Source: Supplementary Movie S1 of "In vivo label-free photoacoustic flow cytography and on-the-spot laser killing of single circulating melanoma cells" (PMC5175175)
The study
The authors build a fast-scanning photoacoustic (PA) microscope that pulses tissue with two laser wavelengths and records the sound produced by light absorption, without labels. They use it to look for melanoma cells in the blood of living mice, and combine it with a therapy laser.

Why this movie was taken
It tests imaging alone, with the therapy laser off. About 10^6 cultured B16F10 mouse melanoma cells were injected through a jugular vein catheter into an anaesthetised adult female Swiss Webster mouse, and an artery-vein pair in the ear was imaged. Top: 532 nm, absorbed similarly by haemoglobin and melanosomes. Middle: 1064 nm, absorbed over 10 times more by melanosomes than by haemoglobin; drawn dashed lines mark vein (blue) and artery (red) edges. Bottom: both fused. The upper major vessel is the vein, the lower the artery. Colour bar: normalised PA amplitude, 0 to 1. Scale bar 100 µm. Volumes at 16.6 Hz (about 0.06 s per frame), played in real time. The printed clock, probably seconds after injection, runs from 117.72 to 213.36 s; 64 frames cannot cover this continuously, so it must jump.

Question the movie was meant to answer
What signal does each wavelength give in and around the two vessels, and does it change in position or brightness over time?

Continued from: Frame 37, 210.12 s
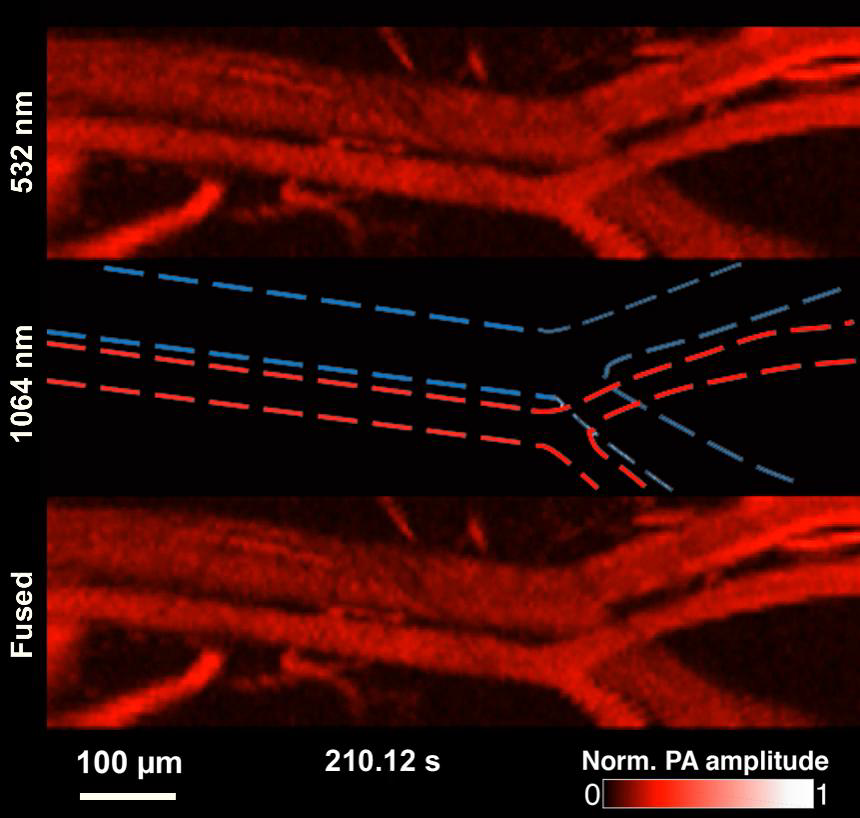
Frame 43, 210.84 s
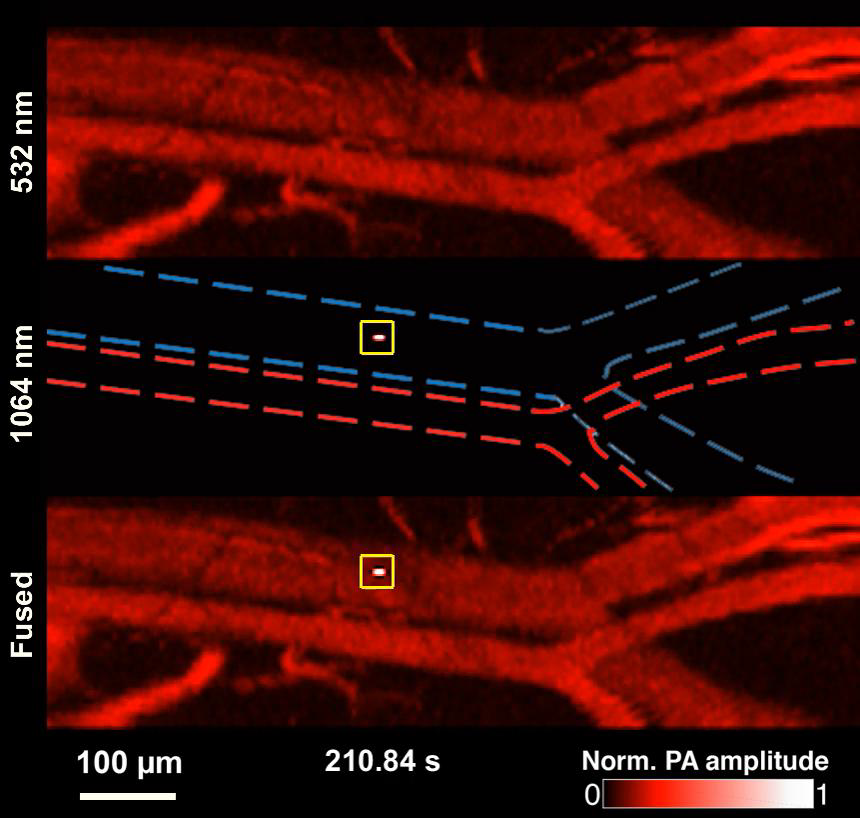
The ear vein is probably draining the same B16F10 cell along its trunk, about 3.5 minutes into the recording's clock. At 210.24 s a compact 1064 nm signal, about 8 µm across, lies roughly 130 µm downstream of the fork, close to the artery-facing wall. It is undetected through 210.72 s. At 210.84 s a stronger signal, about 15 by 10 µm, appears some 65-75 µm farther downstream and nearer mid-lumen.

Both lie in downstream order after the 209.76 s sighting at the junction, but the pace is uneven: about 0.33 mm/s to the first and 0.12 mm/s to the second, with shifts of some 20-30 µm across the stream. Mixing of two streams where the branches join could push a cell sideways. Alternatively, the 210.24 s signal is a second particle: from the junction straight to the 210.84 s position averages about 0.2 mm/s, matching the earlier pace.

The larger signal could be the cell better focused or turned to show more pigment. Haemoglobin again leaves no clear matching spot at 532 nm. The artery is dark at 1064 nm throughout, but so brief a sample cannot show that arterial arrivals have stopped.

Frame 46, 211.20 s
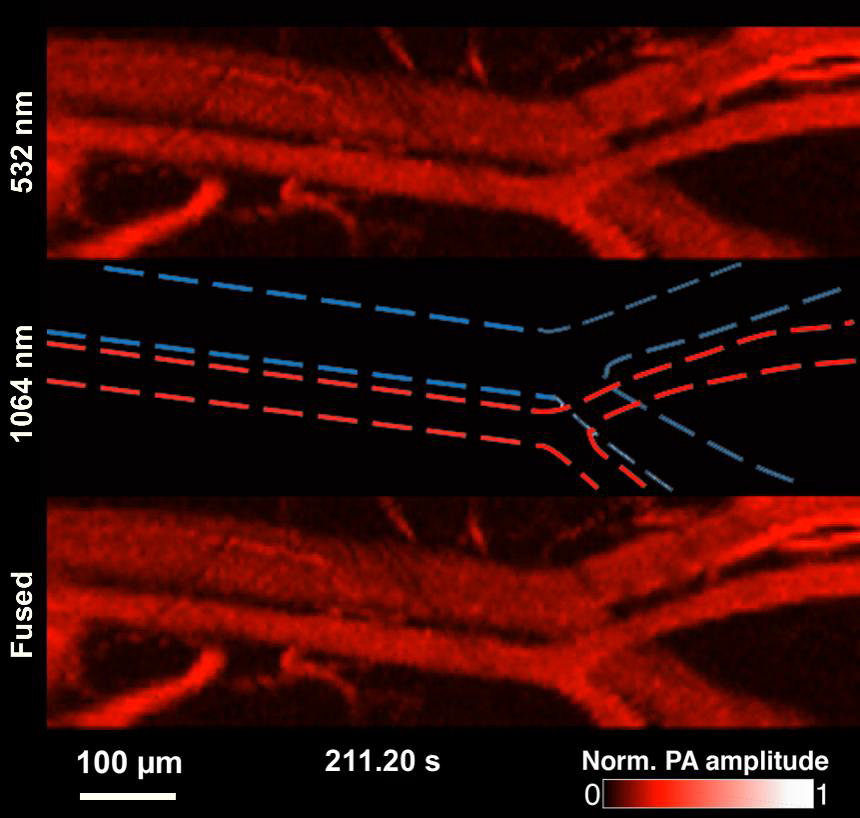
No melanosome-rich particle is detectable in either vessel, but the venous cell has probably not left. The mid-lumen 1064 nm signal seen at 210.84 s is absent 0.12 s later, and both vessels stay dark through 211.20 s. To leave through the trunk, the cell would have had to drain about 350 µm in 0.12 s, at roughly 3 mm/s, some fifteen times its average pace so far. It is more likely still in the trunk with its signal lost through turning or a shift in depth, as in the earlier gaps. Sudden entry into faster flow cannot be excluded. Three dark images are therefore not evidence of clearance.

Haemoglobin still fills both vessels at unchanged widths. A thin 532 nm line along part of the venous trunk keeps its place while 1064 nm signals come and go, so it is probably a fine superficial vessel overlying the vein rather than carried material.

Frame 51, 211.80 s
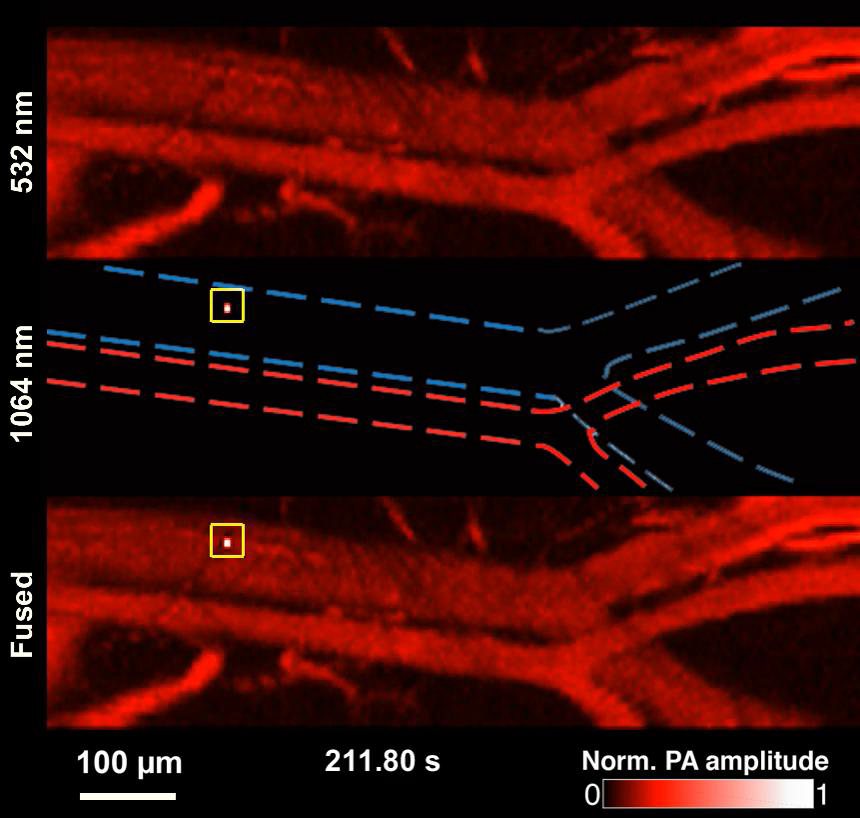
The ear vein is again seen draining a melanosome-rich particle, probably the same B16F10 cell after a long undetected stretch. Both vessels stay dark at 1064 nm through 211.68 s; at 211.80 s a compact, boxed signal, roughly 8 by 12 µm, lies in the venous trunk about 340 µm downstream of the fork and some 25 µm inside the outer wall.

The last sighting was 0.96 s earlier, about 160 µm upstream and at nearly the same distance from the outer wall. One cell would have averaged 0.17 mm/s, within the range of its earlier steps, and would have stayed in one lane of the stream. This supports the view that the preceding dark images were missed detections. A new arrival carried from the fork within 0.12 s would need nearly 3 mm/s, so a separate cell is less likely unless it too had been missed upstream.

Haemoglobin gives no clear matching spot at 532 nm. The thin line over the trunk varies in clarity but keeps its place, as a fixed superficial structure would.

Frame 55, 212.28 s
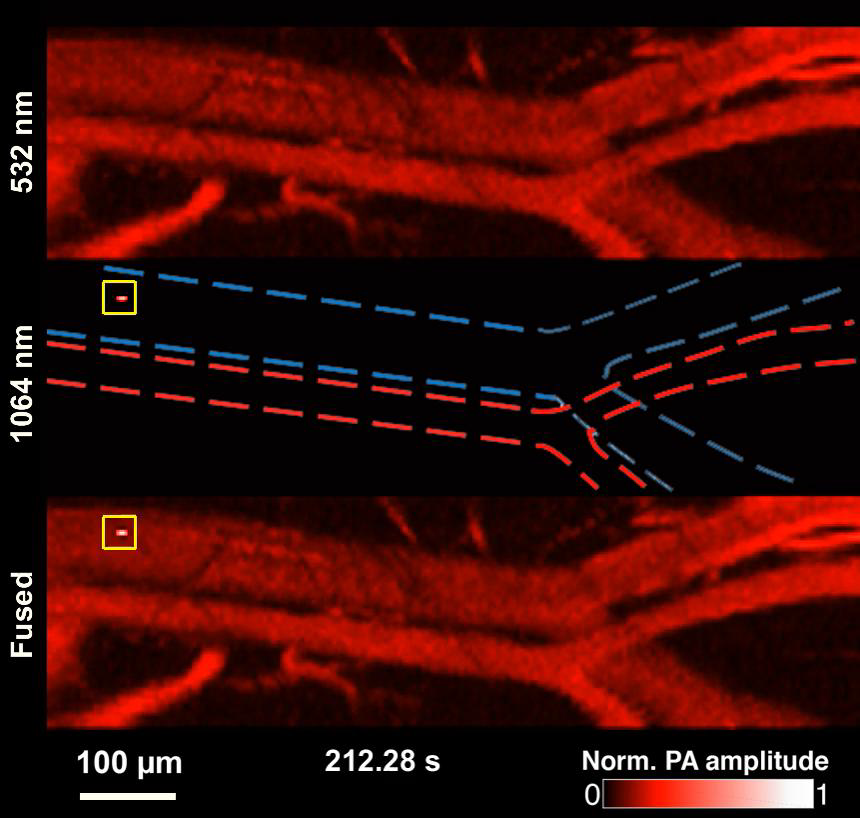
The ear vein carries the melanosome-rich cell farther along its trunk. The 1064 nm signal is undetected from 211.92 s until 212.28 s, when a weaker one, about 14 by 7 µm, appears some 110 µm downstream of the 211.80 s sighting and again about 25 µm inside the outer wall. One B16F10 cell would have averaged 0.23 mm/s, matching the pace of its earlier steps, and it has kept to the same lane. Flow along a fixed lane is what a cell carried in smooth, layered flow should show. Two cells at the same depth and pace are possible but less economical.

A bright 532 nm grain near the artery-facing wall is present at 211.92 and 212.04 s, then vanishes. Blending of successive 532 nm images makes one recording look like two, so it need not have stayed still. It lies behind and well to the side of the cell's course, so it is something else: perhaps another particle too weak at 1064 nm, clustered red cells, or noise. The thin line over the trunk is clear in its old place, which favours a fixed superficial structure.

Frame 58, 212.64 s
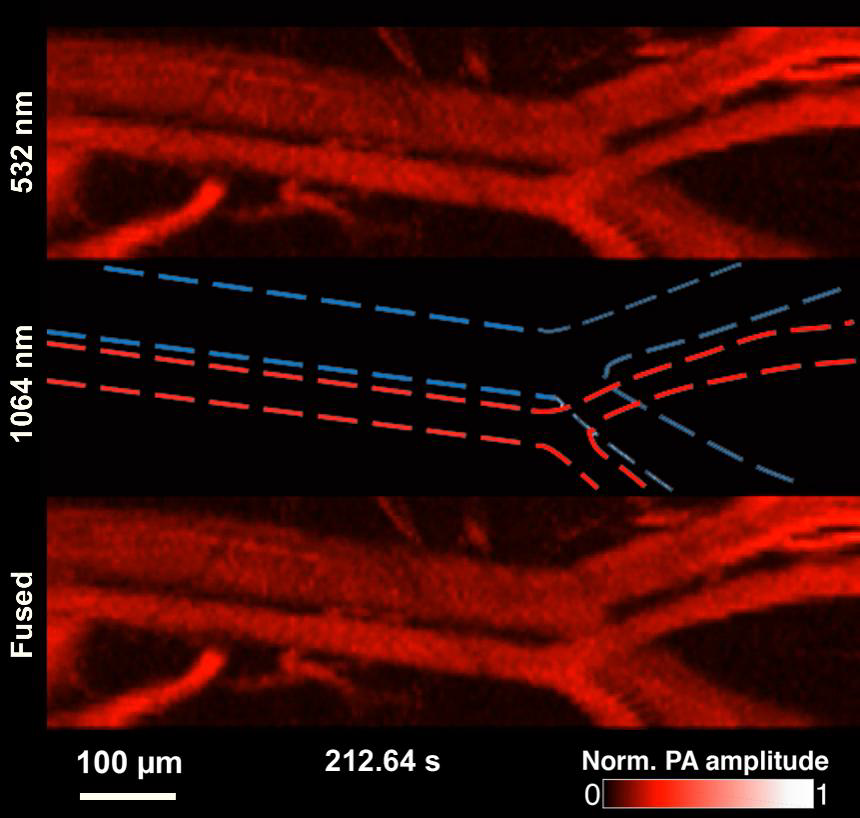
Venous blood is probably carrying the melanosome-rich cell to the downstream edge of the view, though it can no longer be detected. The 1064 nm signal in the trunk at 212.28 s is absent 0.12 s later, and the artery, vein and branches stay dark through 212.64 s. The cell was about 80 µm from the edge. At its average of some 0.2 mm/s it would cover about 70 µm by 212.64 s, so it should just be leaving now, having been in view but undetected in most of these images. Faster exit needs 0.7 mm/s or so and remains possible. Lasting attachment to the wall cannot be tested without a signal, but nothing in its steady progress suggests it.

Haemoglobin still fills both vessels at unchanged widths. The thin line over the venous trunk stays in place though its clarity varies, again favouring a fixed structure. The dark images do not show clearance of melanoma cells from the circulation.

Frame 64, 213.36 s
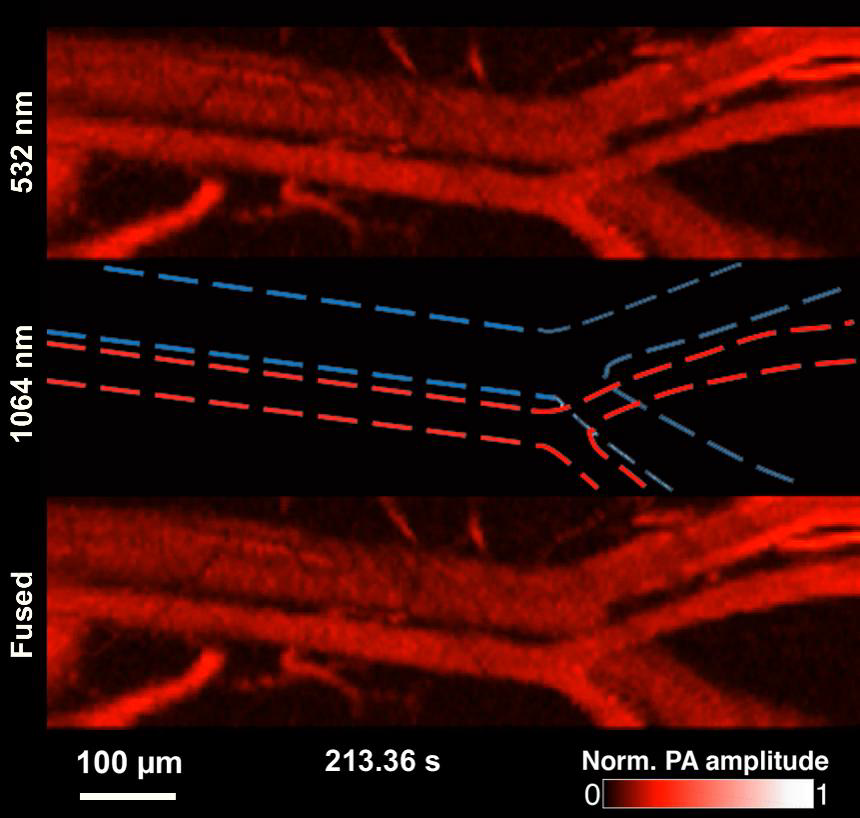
No melanosome-rich particle is detectable in either ear vessel. Both stay dark at 1064 nm through 213.36 s, about 1.1 s after the last venous sighting. At its earlier pace the B16F10 cell would have passed out of view by about 212.7 s, so darkness from then on fits its drainage toward the body. A slower or fixed cell that gives no signal cannot be ruled out, and so short a wait does not show clearance of melanoma cells.

Haemoglobin still fills both lumens at unchanged widths. The fine line over the venous trunk and the thin dark lines crossing it vary in clarity but keep their places, so they are probably superficial structures and their shadows rather than anything in the blood.

Taken together, the movie mainly shows two passages. Near 2 minutes a particle advances down the artery and into a branch at about 0.3 mm/s; near 3.5 minutes another advances from a venous branch down the trunk at about 0.2 mm/s. Each is seen only now and then, and the 88 s gap prevents any link between them. Two other brief venous signals, at 120.48 and 209.40 s, lie off these courses.

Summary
An artery and a vein run side by side in the mouse ear, the artery delivering blood and the vein draining it. Red cells fill both, so haemoglobin outlines them at 532 nm throughout, with no clear change in width. Against this, the movie mainly shows two passages of melanosome-rich particles, most likely single injected B16F10 cells. To reach the ear artery, a cell must have crossed the lungs or bypassed their capillaries.

From 118.32 to 120.48 s one particle is seen seven times, each time farther downstream: along the vein-facing side of the artery, through the fork and into the upper branch, averaging about 0.3 mm/s. The movie then jumps from 120.72 to 208.92 s. From 209.04 to 212.28 s a particle is seen eight times in downstream order from the upper venous branch to the far trunk, averaging about 0.2 mm/s; the 210.24 s sighting swings sideways and could be another. Separate venous signals appear once each at 120.48 and 209.40 s. Between sightings the cell is probably in view but undetected. Both vessels are dark from 212.40 to 213.36 s, fitting the venous cell's exit near 212.7 s.

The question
The movie answers this clearly for signal, and reasonably for motion. At 532 nm, haemoglobin fills both vessels and their neighbours; position is stable, with modest brightness changes. At 1064 nm, blood and tissue look dark (117.72, 211.20, 213.36 s) except for brief, compact signals inside the vessels: arterial at 118.32, 118.68, 119.16-119.28, 119.64 and 120.36-120.48 s; venous at 120.48, 209.04-209.16, 209.40 (two), 209.76, 210.24, 210.84, 211.80 and 212.28 s. They move toward the branches in the artery and toward the trunk in the vein, while brightness rises and falls irregularly. Speeds assume the printed clock. Each 532 nm image blends with the one before, so 532 nm grains that seem to persist are not held in place. In the study's control recording before cell injection, no comparable bright spots appear, which supports injected cells as the source, but identity of each spot is not independently confirmed.

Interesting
1. The cells travel slowly, in steps of about 0.1-0.4 mm/s, and the arterial one starts within about 10 µm of the wall. Injected tumour cells in a mouse skin vessel also averaged under 1 mm/s, slowest at the wall (PMC3908955). Wall contact, or slow ear flow under anaesthesia, could explain this. Confidence is moderate for the speed, low for the cause. Line scans of red cells beside each tumour cell, with and without adhesion blockade, would separate them.

2. Each cell is detected in only about a third of the images during its passage (7 of 19 in the artery, 8 of 28 in the vein). Turning, depth or patchy pigment could hide it; at 209.64 s a 532 nm grain on the cell's course may show it while 1064 nm is dark. Confidence is moderate. Faster volumes with a fluorescent label would give the true detection rate, which matters for counting cells or triggering a laser.

3. Signals range from about 6 to 19 µm, and some are uneven or two-part (209.04-209.16 s). A tumbling cell, a travelling pair or scan motion could do this. Confidence is moderate for real variety, low for its cause. Membrane- and nucleus-labelled cells, imaged in blood samples and in vivo, would help.

